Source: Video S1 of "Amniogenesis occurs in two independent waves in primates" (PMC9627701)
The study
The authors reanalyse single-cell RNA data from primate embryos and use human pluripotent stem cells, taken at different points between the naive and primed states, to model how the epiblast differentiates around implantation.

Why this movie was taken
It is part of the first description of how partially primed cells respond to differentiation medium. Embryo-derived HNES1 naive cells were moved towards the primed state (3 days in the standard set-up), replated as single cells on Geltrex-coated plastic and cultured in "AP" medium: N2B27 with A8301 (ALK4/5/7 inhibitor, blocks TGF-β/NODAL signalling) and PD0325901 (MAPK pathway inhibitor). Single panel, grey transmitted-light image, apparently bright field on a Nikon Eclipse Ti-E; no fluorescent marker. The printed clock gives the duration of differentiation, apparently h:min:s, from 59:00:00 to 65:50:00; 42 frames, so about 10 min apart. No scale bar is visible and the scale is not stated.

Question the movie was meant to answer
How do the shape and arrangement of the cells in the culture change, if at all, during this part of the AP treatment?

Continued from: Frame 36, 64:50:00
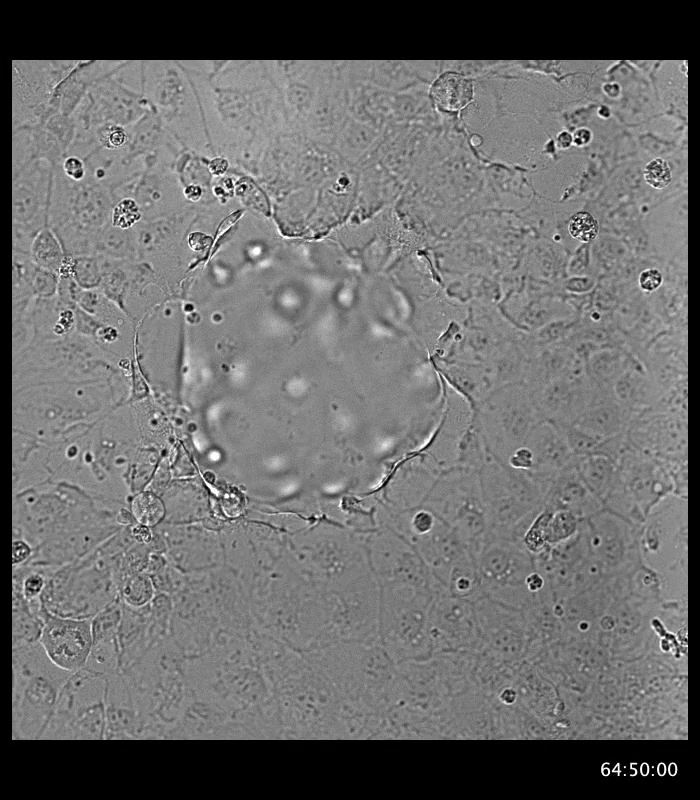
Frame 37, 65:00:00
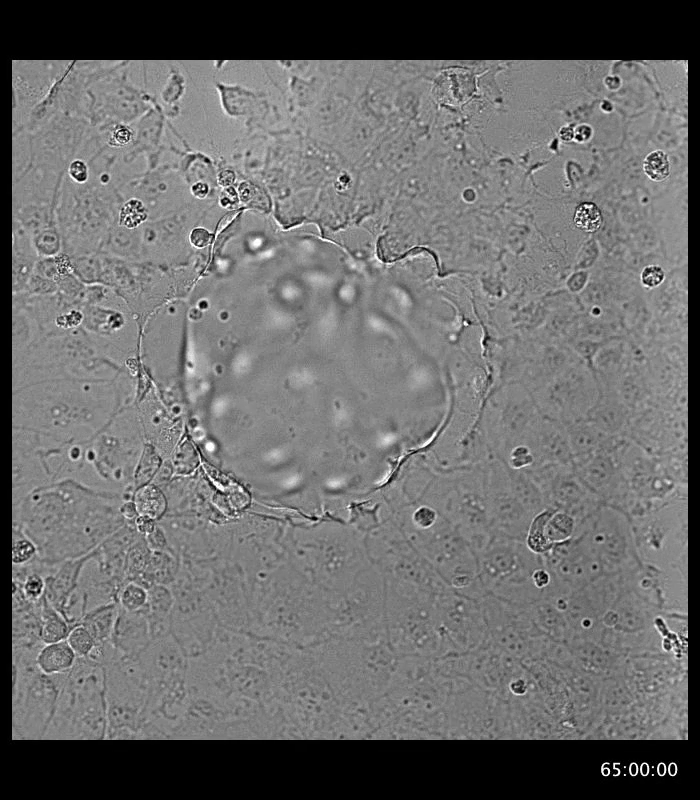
The large lower-left cell completes a three-way division. Three smaller, rounded cells now occupy its place, one for each of the three chromosome masses seen at 64:50, so cleavage took ten minutes or less. Such daughters probably receive unequal chromosome sets, which the movie cannot show.

The dome's sideways pull stops. The forked strand at its right wall disappears and the upper-right wall bulges outward, but the blurred cell centres stay about where the pull left them, with only a small upward drift at left, so the tether has probably failed or relaxed without an immediate recoil of the whole roof. Along the upper right, anchored cells curl into a sharp, scalloped edge separate from the dome wall, again suggesting retraction around it.

At the top, the granular sphere flattens onto pointed attachments and its neighbour's curled edge disappears, consistent with re-spreading. Farther left, a cell draws into a concave shape beside a new smooth gap, so the sheet's contraction continues elsewhere.

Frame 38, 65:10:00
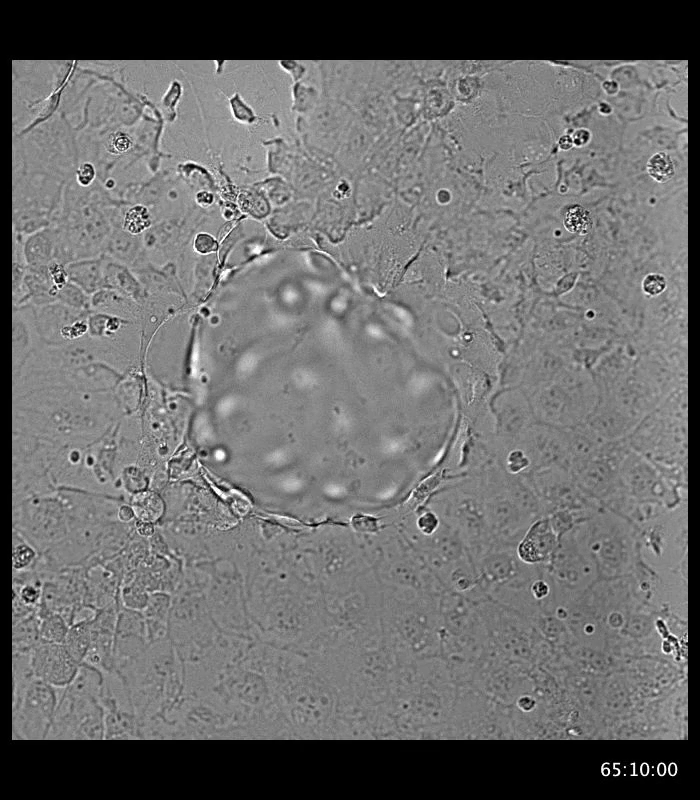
The dome rounds up without clearly enlarging, as if the load on its wall shifts from one side to the other. Its upper wall settles inward and becomes more distinct from the anchored cells around it, while the indented lower-right wall bulges outward into a smooth curve. The blurred cell centres move together away from the left lobe, undoing much of the earlier sideways pull, and keep their arrangement, so the lifted cells probably remain sealed. Release of the lower-right edge would explain this: a granular spindle now lies outside the wall where a taut, irregular rim ran. At the upper right, the scalloped edge gives way to a thin zone with radial lines, either a spreading lamella or retraction fibres.

The top gap opens quickly as its concave cell shrinks to a compact body and the granular sheet beside it ends in a ragged margin. Farther right, two rounded cells replace the single granular one; division is possible, but so is separation of overlapping cells. The three daughters at lower left flatten back into the sheet, as cells normally do after mitosis.

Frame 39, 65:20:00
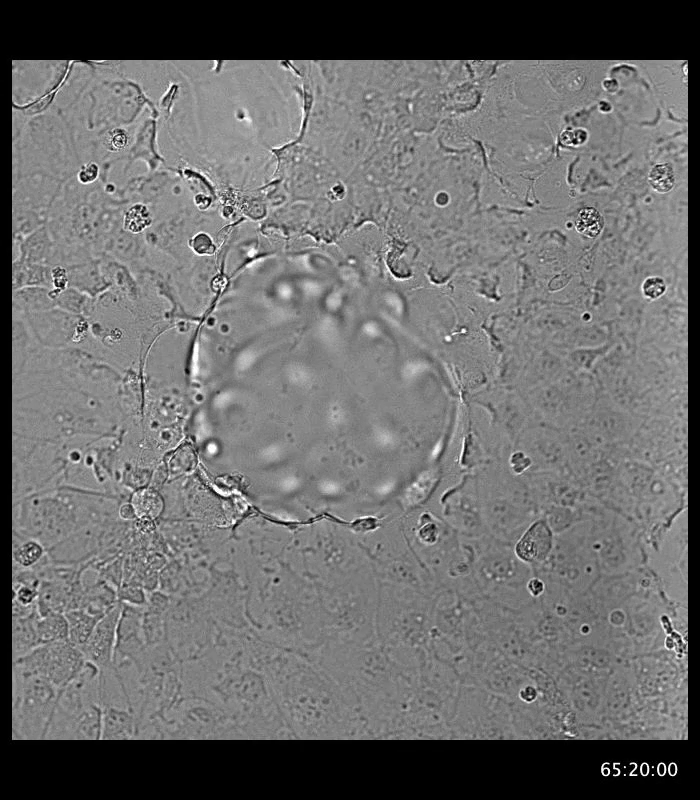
A second part of the sheet now appears to lift. The top opening rounds out within ten minutes: its granular border pulls into smooth arcs between pointed attachments, and the compact body that stood inside it at 65:10 becomes a bright, blurred spot ringed by faint, out-of-focus curves. A thin roof rising over the gap and carrying that cell with it would explain this, as in the first dome; retraction alone would not blur it.

The first dome keeps working its base loose. At the lower right, the granular spindle that lay outside the wall broadens and now sits within its curve, as if the wall were beginning to take it up, though it is still granular and near focus. At the upper right, the thin radial zone contracts into curled crescents standing apart from the wall, which favours retraction over a spreading lamella. The blurred cell centres drift slightly up the left side but keep their arrangement, so the dome is probably still sealed. Its lower rim draws into a taut, kinked line.

Branched threads at the upper right and a ragged right margin suggest further retraction. The two rounded cells near the top flatten, leaving division there unproven.

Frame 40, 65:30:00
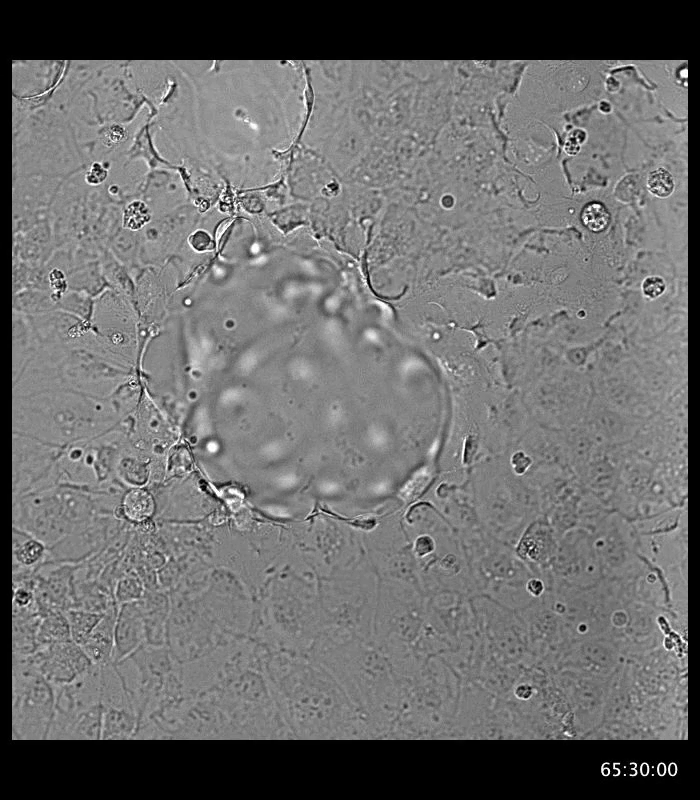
The dome loses its anchorage along its upper-left side, the largest single release of its base in several frames. The taut, in-focus rim there disappears within ten minutes and blurred, bright shapes take its place, so those cells have probably been pulled off the plastic and lifted. A smooth region now extends out to the thin arc farther left, which thickens and joins a straight strand to the lower-left rim, as if this outer line now carries the load. It could be a new base for the blister or a stretched neighbouring cell.

The right wall draws in slightly and the blurred cell centres keep their arrangement, so fluid and tension have probably been redistributed without the dome bursting. The lower rim kinks more sharply, suggesting local traction.

At the upper right, the crescents join into one long hooked edge, and the branched threads farther out give way to curled margins around smooth gaps. In the top opening the blurred spot elongates and faint curves persist around it, which fits a second, smaller swelling better than an empty tear.

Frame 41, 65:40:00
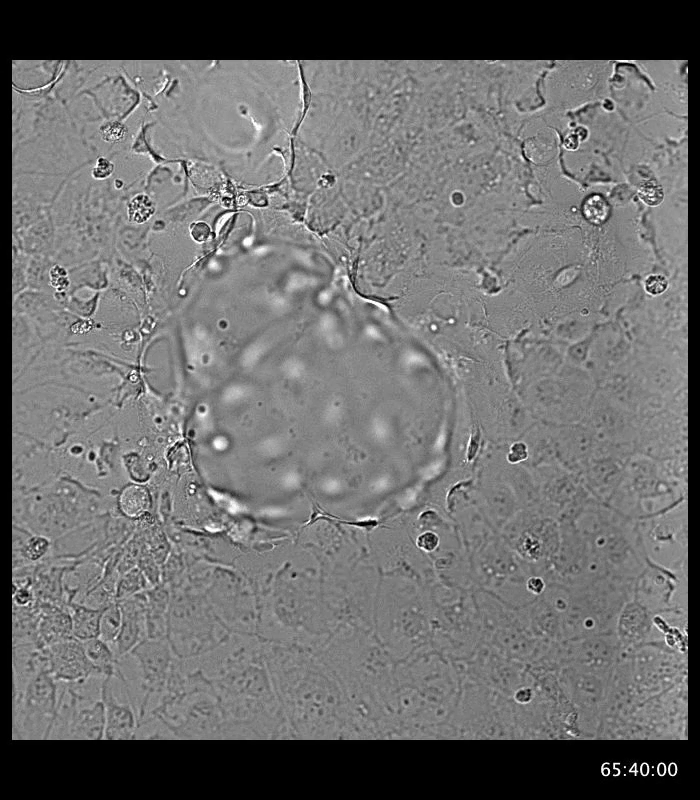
The dome now peels away along much of its lower base, leaving a short, kinked anchor as its clearest attachment there. The granular cell at the lower-right rim, in focus at 65:30, becomes bright, blurred shapes along a wall that bulges slightly outward. At lower left, the taut rim turns into a smoother, blurred curve, so cells on both sides of the anchor have probably been lifted off the plastic. The blurred cell centres keep their arrangement, so the dome is probably still sealed.

The straight strand at left disappears and the thin arc shrinks, staying outside a separate dome wall. The arc therefore looks more like a stretched neighbour or a small separate lobe than the new base I suggested at 65:30.

Inside the top opening, the blurred curves close into a broad arc around the bright body, so a second swelling is probably growing there while its border redraws into a longer strand. At the upper right the hook straightens. Far right, a broad, very flat cell with an oval nucleus stands out more clearly, while a granular oval cell newly distinct at lower right could be contracting or rounding for mitosis.

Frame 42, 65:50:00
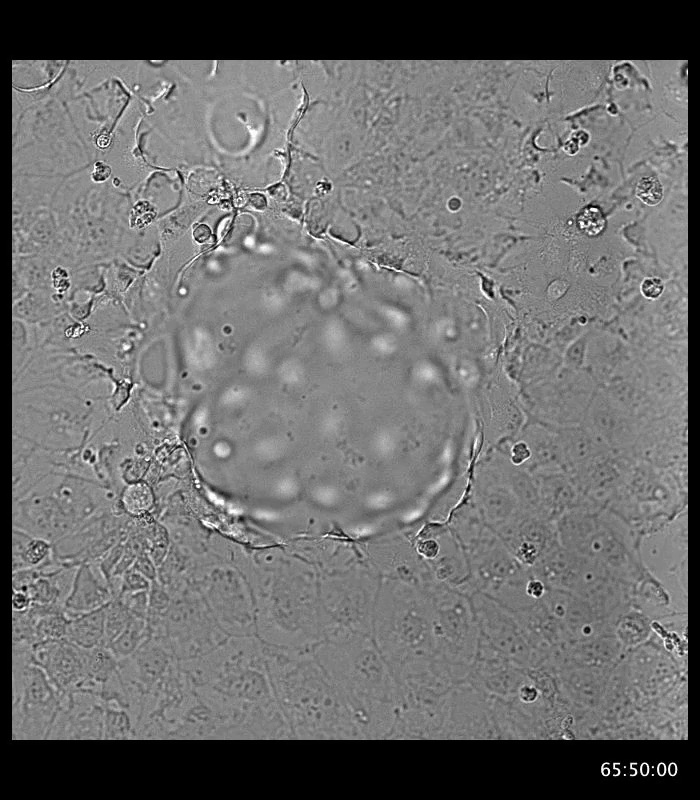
The dome enlarges again, mainly by peeling the sheet off the plastic along its right and upper-right base; its footprint is now roughly a fifth larger than at 65:30. The upper-right hook disappears, a short, straighter rim takes over farther out, and additional blurred cell centres appear between the old and new edges. On the right, the separate crescents outside the wall give way to one taut, irregular rim, so the base there has probably widened to reach them. Older blurred cell centres at left barely move while those at right shift outward, as expected if a still-sealed wall stretches locally; continued fluid entry is likely but not shown. The kinked lower anchor flattens into a longer rim, spreading its load.

The stretched nucleus of the broad cell at far right becomes rounder, suggesting that tension on it relaxes. Inside the top opening, the blurred arc sharpens into a nearly closed, rounded wall around the bright body, so a second, small swelling is now likely.

Filming thus ends with a contractile, epithelium-like sheet, one large unburst dome and probably a second one forming; neither establishes amnion identity.

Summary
Partially primed human pluripotent cells, with NODAL and MAPK signalling blocked, behave here as a thin, contractile, epithelium-like sheet that lifts locally into a probably fluid-filled dome. At 59:00 they are already flat, mostly polygonal and nearly confluent, and cells then repeatedly contract and re-spread. Left of centre a smooth area forms from 59:20 to 60:00. It looks like a tear, but nuclei fade in there in place by 60:40 without an advancing edge, then blur and swell from 61:30 to 62:30 while marks on the plastic below stay sharp. Thin cells therefore probably roofed it and rose. A convex rim at 63:40 and many out-of-focus cell centres at 64:00 show a multicellular blister. Its footprint stays within about 5% until 65:30 while its base works loose, then grows by roughly a fifth by 65:50 without bursting. A second, smaller swelling probably begins at the top from 65:20. Some cells still divide: one in two at 63:30–63:40, and a very large one in three at 64:50–65:00. Fluid pressure, wall tension and failing adhesion would explain the dome; transport and pressure were not measured.

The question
The movie answers largely. Arrangement changes: a flat sheet (59:00) becomes a contractile sheet with one large dome (swelling at 62:30, clear at 64:00, largest at 65:50). Most cells outside it remain broad, flat and polygonal, so individual shape changes less. Companion movies of this study show that the dome is no accident of one field: domes cover a whole culture from partially primed cells over the same hours, whereas cells taken directly from the naive state form them later and smaller. Confocal stacks show hollow domes roofed by cells with E-cadherin borders and GATA3-positive nuclei. Flattening happened before 59:00, and no culture without AP is shown, so the change cannot be assigned to AP from these movies. Shape cannot distinguish amnion from trophectoderm: naive cells under the same two kinds of inhibitor make a flat trophectoderm-like sheet and adherent cysts (PMC8189439).

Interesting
1. The dome (62:30–65:50) could mean that the cells have sealed junctions and pump ions and water basally, as dome-forming epithelia do (PMC10690596). I am confident of a multicellular blister, less so of active transport. ZO-1 staining, a dextran leak test and ouabain would test this.

2. The base detaches in steps, with cells retracting into pointed remnants before the wall moves out (65:20–65:50). Adhesion and actomyosin tension may therefore limit growth. I am moderately confident of the stepwise peeling, not of its cause. Laser cutting of the rim, low-dose blebbistatin and stronger matrix coating would separate pull from pressure.

3. A large lower-left cell condenses its chromosomes at 63:20, holds a bent and then branched plate until 64:40, separates three chromosome masses at 64:50 and leaves three cells at 65:00. I am confident of the tripolar division. Polyploidy is a likely cause, since doubled cells can divide this way (PMC3208627), and it fits the great variation in cell size, but my confidence there is low to moderate. DNA-content measurements with centrosome staining would test it, and H2B imaging would show how often it happens.

